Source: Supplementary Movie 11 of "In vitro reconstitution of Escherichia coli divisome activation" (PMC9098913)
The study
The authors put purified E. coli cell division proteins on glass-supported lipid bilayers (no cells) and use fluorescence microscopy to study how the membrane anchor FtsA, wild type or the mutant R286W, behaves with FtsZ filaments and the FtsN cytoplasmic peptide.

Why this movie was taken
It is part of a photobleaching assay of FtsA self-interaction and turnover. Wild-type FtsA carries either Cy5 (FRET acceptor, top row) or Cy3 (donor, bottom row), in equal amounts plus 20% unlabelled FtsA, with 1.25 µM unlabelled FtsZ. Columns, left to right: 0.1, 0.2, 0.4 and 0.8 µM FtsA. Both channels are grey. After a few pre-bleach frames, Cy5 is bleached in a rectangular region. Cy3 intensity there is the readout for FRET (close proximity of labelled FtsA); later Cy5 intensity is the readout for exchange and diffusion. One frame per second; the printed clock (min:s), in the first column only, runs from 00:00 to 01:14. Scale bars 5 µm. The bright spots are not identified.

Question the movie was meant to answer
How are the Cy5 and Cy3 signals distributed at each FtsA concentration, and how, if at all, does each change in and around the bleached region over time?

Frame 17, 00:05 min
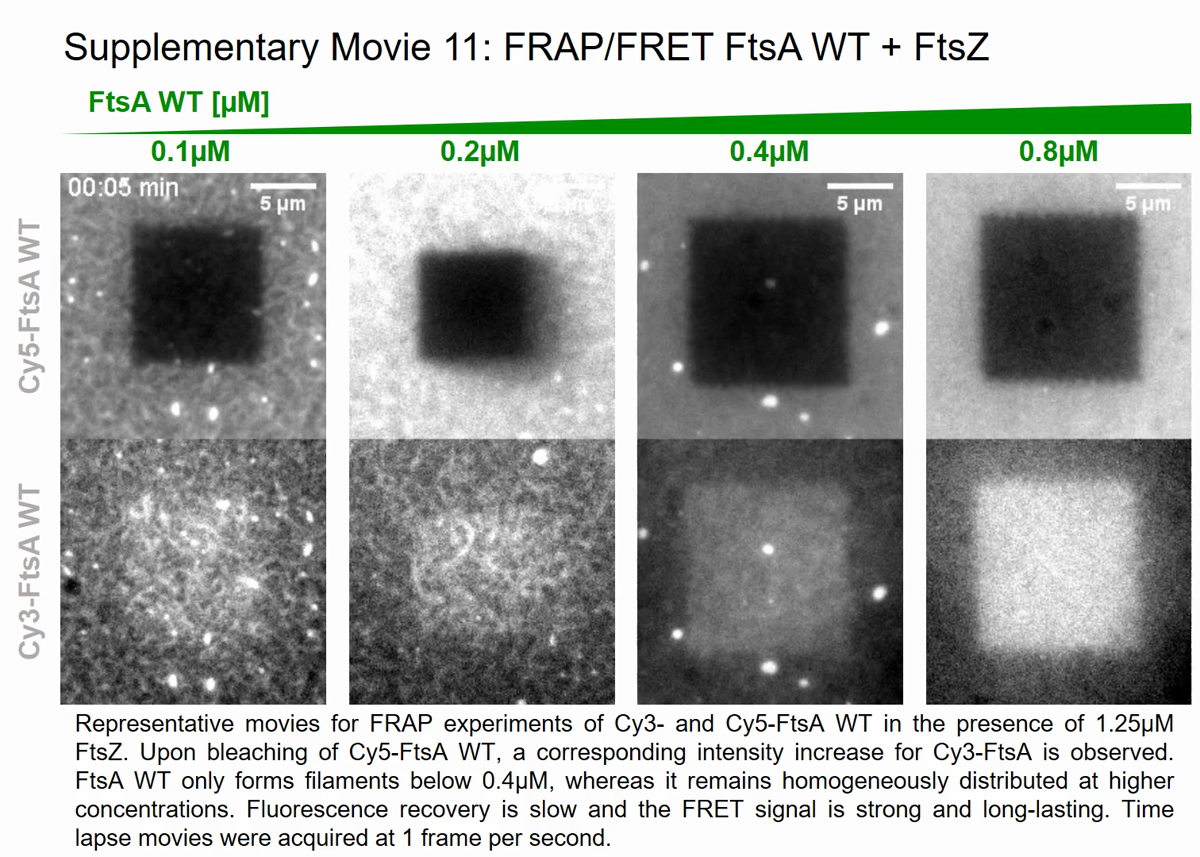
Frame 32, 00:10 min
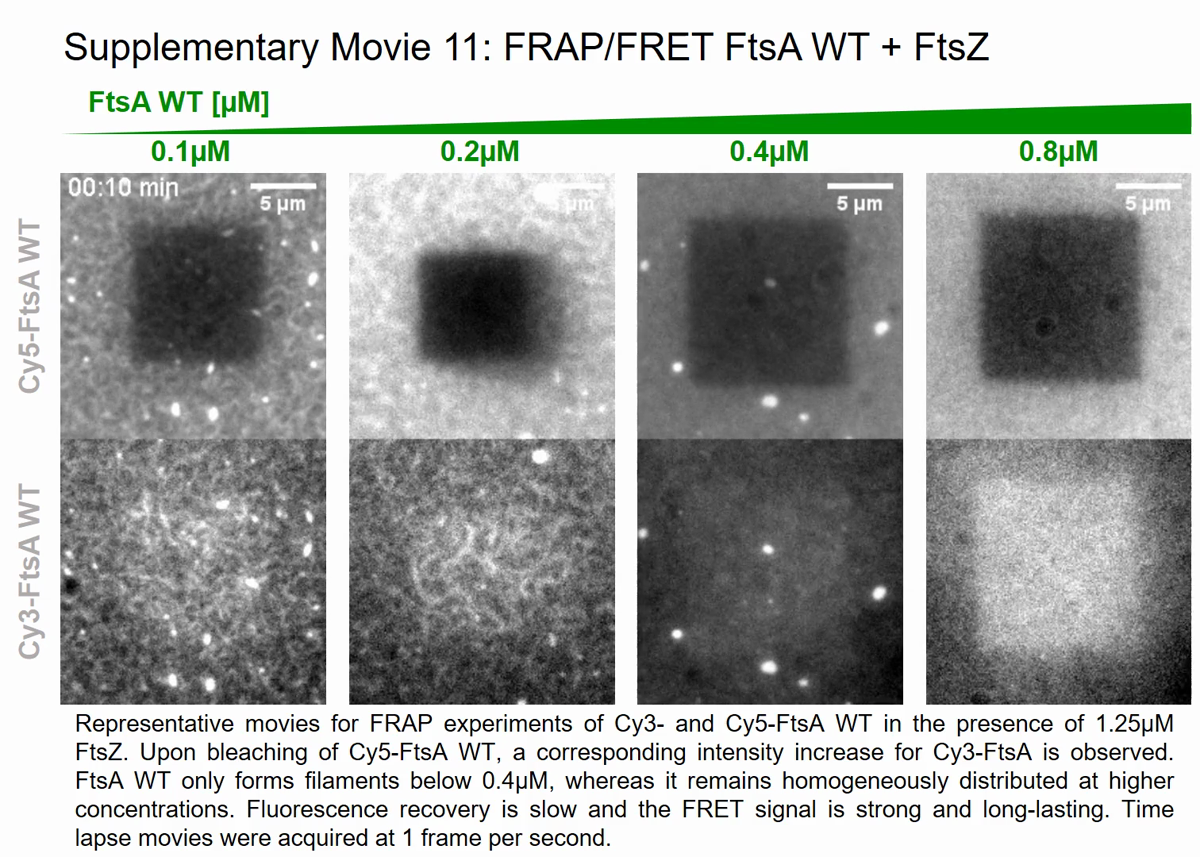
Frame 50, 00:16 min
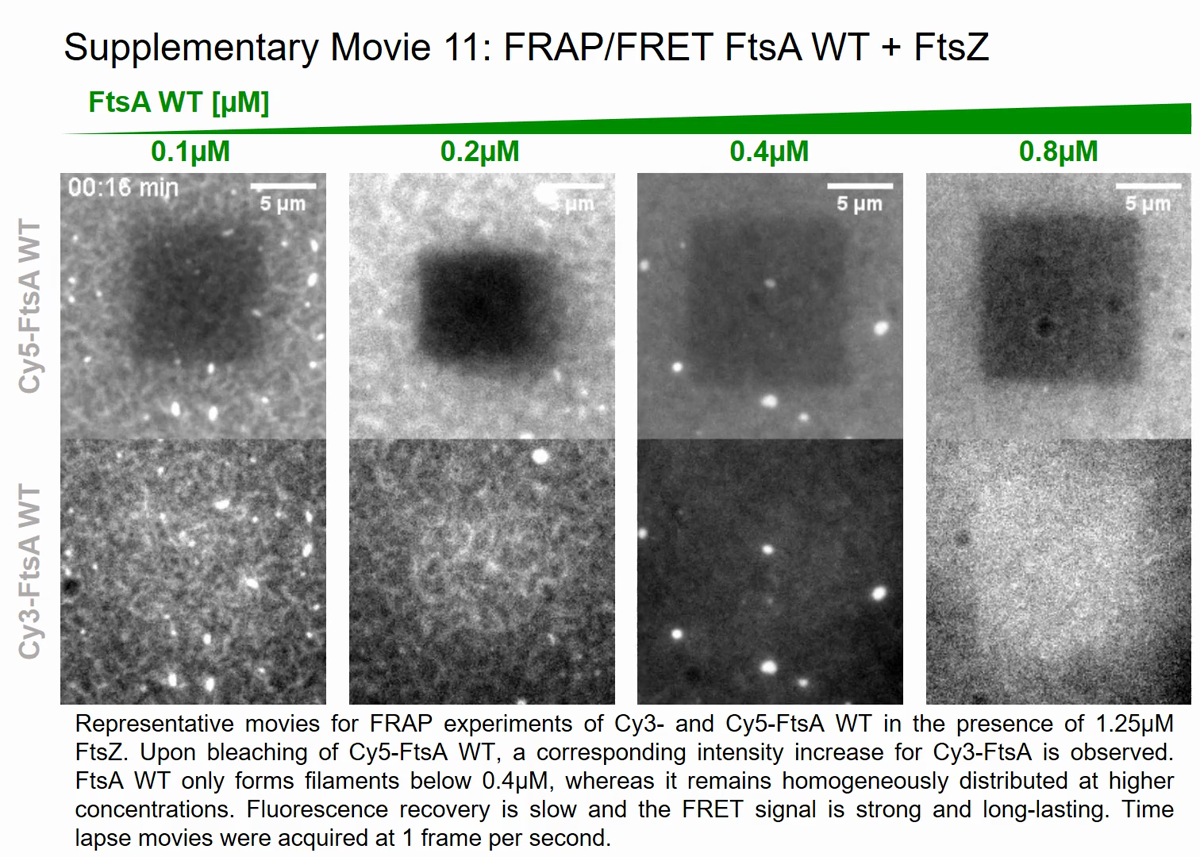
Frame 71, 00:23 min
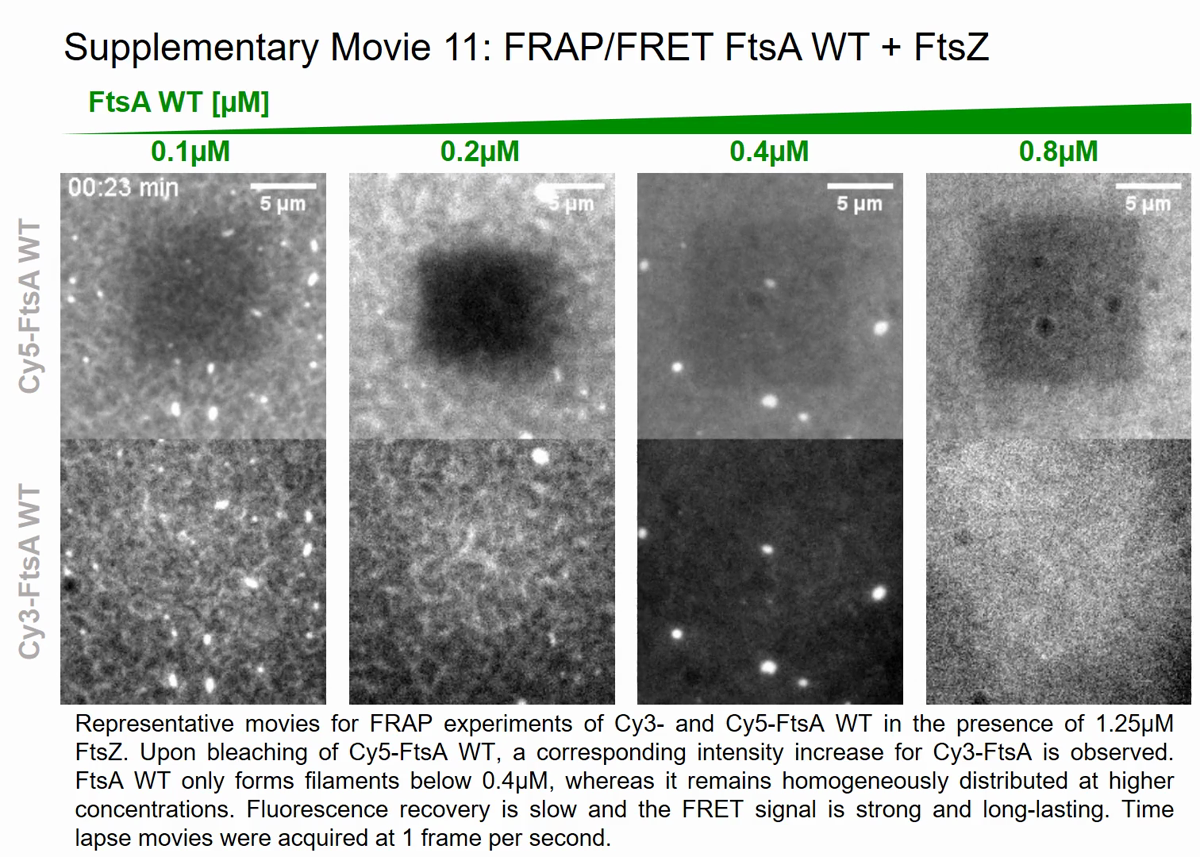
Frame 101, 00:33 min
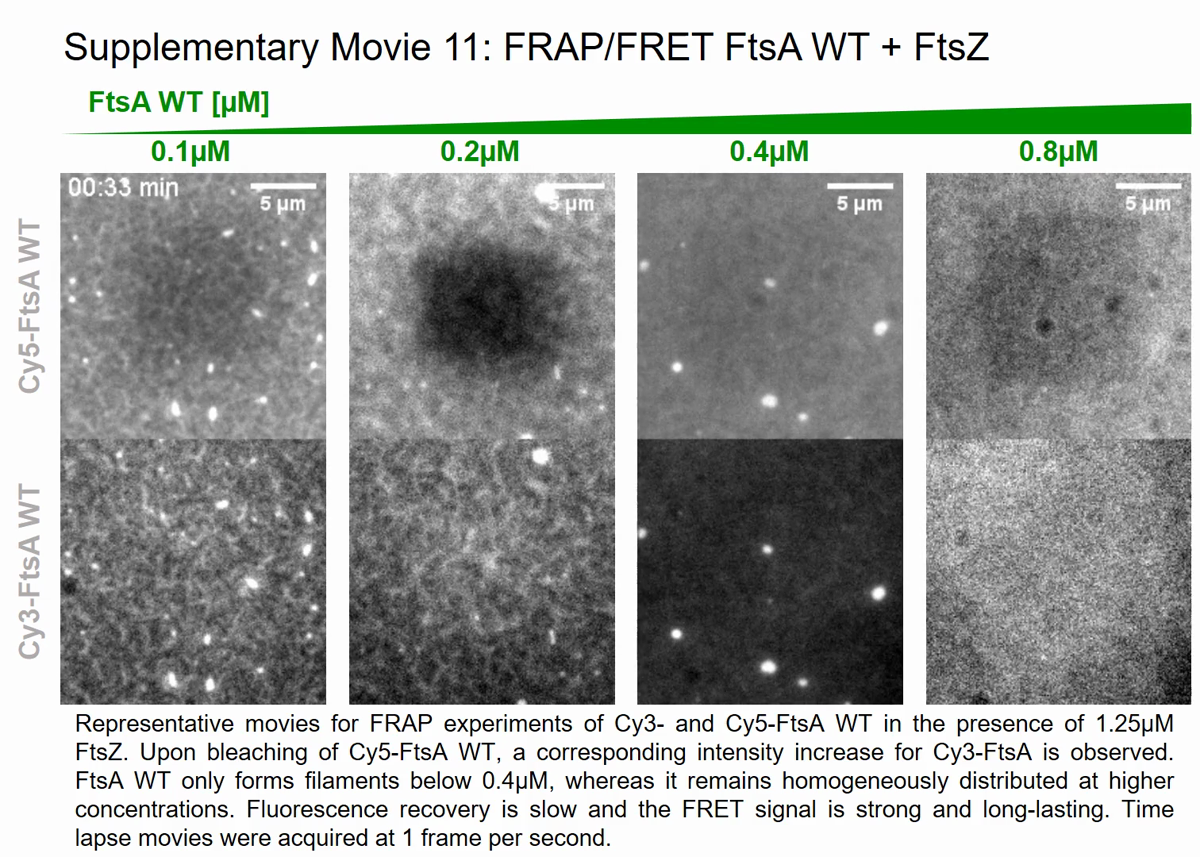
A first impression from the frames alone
FtsA turnover is slowest at an intermediate concentration, at the edge of the mesh regime. Frames: the Cy5-poor core at 0.2 µM is still visible 69 s after the bleach. At 0.4 µM it is lost by about half a minute, at 0.8 µM it is nearly closed by the end, and at 0.1 µM it is barely visible. The 0.1 and 0.2 µM rectangles are smaller than those at 0.4 and 0.8 µM, so pure lateral mixing should have erased them sooner, not later. Known: if recovery is limited by unbinding, it should not depend on region size and reports dwell time. Inference: FtsA may be held best where FtsA and FtsZ co-assemble most fully, by contacts with both itself and filaments. The even layer at higher FtsA may include a second, weakly held population not locked to FtsZ. This is one field per concentration, and stretched contrast exaggerates the 0.2 µM core.

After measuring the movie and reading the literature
Slow recovery at 0.2 µM is mostly display
In this one movie the dark bleached square lingers longest at 0.2 µM FtsA mainly because that panel's brightness scale changed over time; once corrected, the bleached dye recovers about as fast as at 0.1 µM, although a second dye in the same field still changes most slowly there.

FtsA anchors FtsZ filaments to the membrane, and how fast it comes and goes sets whether it can follow them. The first reader saw the bleached Cy5 square last longest at 0.2 µM and proposed that FtsA is held best at the edge of the mesh regime. There is one field per concentration, so nothing here can establish a trend by itself.

First, what went against me. The Cy3 donor, whose display is stable at 0.2 µM, decays slowest there: half in 22-25 s, against 10-12 s at 0.1 µM, with a fifth left at the end. I cannot explain it. Raw stacks and other bleach sizes were not available.

The Cy5 square, however, cannot be read by eye. At the bleach its unbleached surround leaps from 76 to 221, then slides to 93. Mapping that surround across the bleach gives slope 0.56 and offset +174. This happens in 2 of 4 Cy5 columns, 0.2 and 0.8 µM, and in 3 of 4 in the mutant movie. A scale that keeps the darkest area near black makes a refilling hole look empty.

I measured depth in units of the surrounding texture, which a linear stretch cannot alter. Rates become 0.024, 0.026, 0.069 and 0.077 per second from 0.1 to 0.8 µM; as displayed, 0.2 µM read 0.0043. Imposing per-frame stretching on the two stable columns made false slow cores in both, and the correction removed them. Clipped pixels do not explain the result; in a later window 0.2 µM is about 15% slower than 0.1 (0.025 against 0.029), far from the sixfold gap on screen.

One contrast survives: the two mesh fields recover 1.7-3 times more slowly than the two even fields. But the paper's independent experiments, analysed from raw data, show WT+FtsZ off-rates nearly flat over this range (Methods). Single-molecule lifetimes rise with concentration rather than peak at 0.2 µM. My edge-broadening estimates fall with FtsA, as the paper's diffusion does. The mutant movie is fastest at 0.2 µM. Five searches found no reported minimum.

Conclusion: the dark core is on the screen, and its striking Cy5 persistence in this field is mainly a contrast effect. A best-holding concentration is not supported, and a second weakly held population was not tested. The slow donor is an open point in one field.

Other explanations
(1) True minimum of unbinding at 0.2 µM (the finding). For: donor slowest there, 1 of 1 field; late-window Cy5 about 15% slower than at 0.1. Against: full-window corrected Cy5 equal; Fig. 3i flat over replicates; WT single-molecule lifetimes, no FtsZ mentioned, rise from 19 to 35 s. About 6% as a general property.
(2) Mesh fields (0.1, 0.2) slower than even layers (0.4, 0.8). For: corrected k differs 1.7-3x by window, 2 fields against 2. Against: Fig. 3i flat. About 75% real in these four fields, about 7% general.
(3) Field differences in bleach dose or bilayer. For: at 0.2 the first post-bleach blur is asymmetric, 1.45 vs 0.99 µm; dots scatter widely in Fig. 3i. May explain the donor; untested.
(4) Lateral mixing. Edge broadening gives D about 0.05, 0.03, 0.01-0.03, 0.0015 µm²/s, falling with FtsA as in Fig. 3j. The reader is right that box size alone does not set the order, but D is not equal across columns.

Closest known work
Nearest, opened: PMC9098913 (source): same assay and concentrations, independent experiments, off-rates steady with concentration. Left as new: only that this display exaggerates persistence, and an unexplained slow donor in one field. PMC9643529 (its correction, opened): WT lifetime 19.4 s at 0.1 and 35.1 s at 0.8 µM. PMC7613929 (opened, keyword passages): FtsA minirings and double filaments; no exchange kinetics in those passages. PMC5508204 (abstract only, not opened): minirings. Five searches returned no turnover minimum at intermediate FtsA.

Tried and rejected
Grey values read directly: rejected, scale changes in 2 of 4 columns. Spot amplitude as gain: 0.2 half-recovery 25 s, agrees, but only 210 pixels. Long fits at 0.4 and 0.8 diverged once the hole vanished; windows cut to 50-60 s. Clipping as the cause of the corrected result: tested and excluded. Donor decay kept as evidence against. Single-molecule tracking in Movie 10 not done: dye bleaching confounds it at one frame rate.

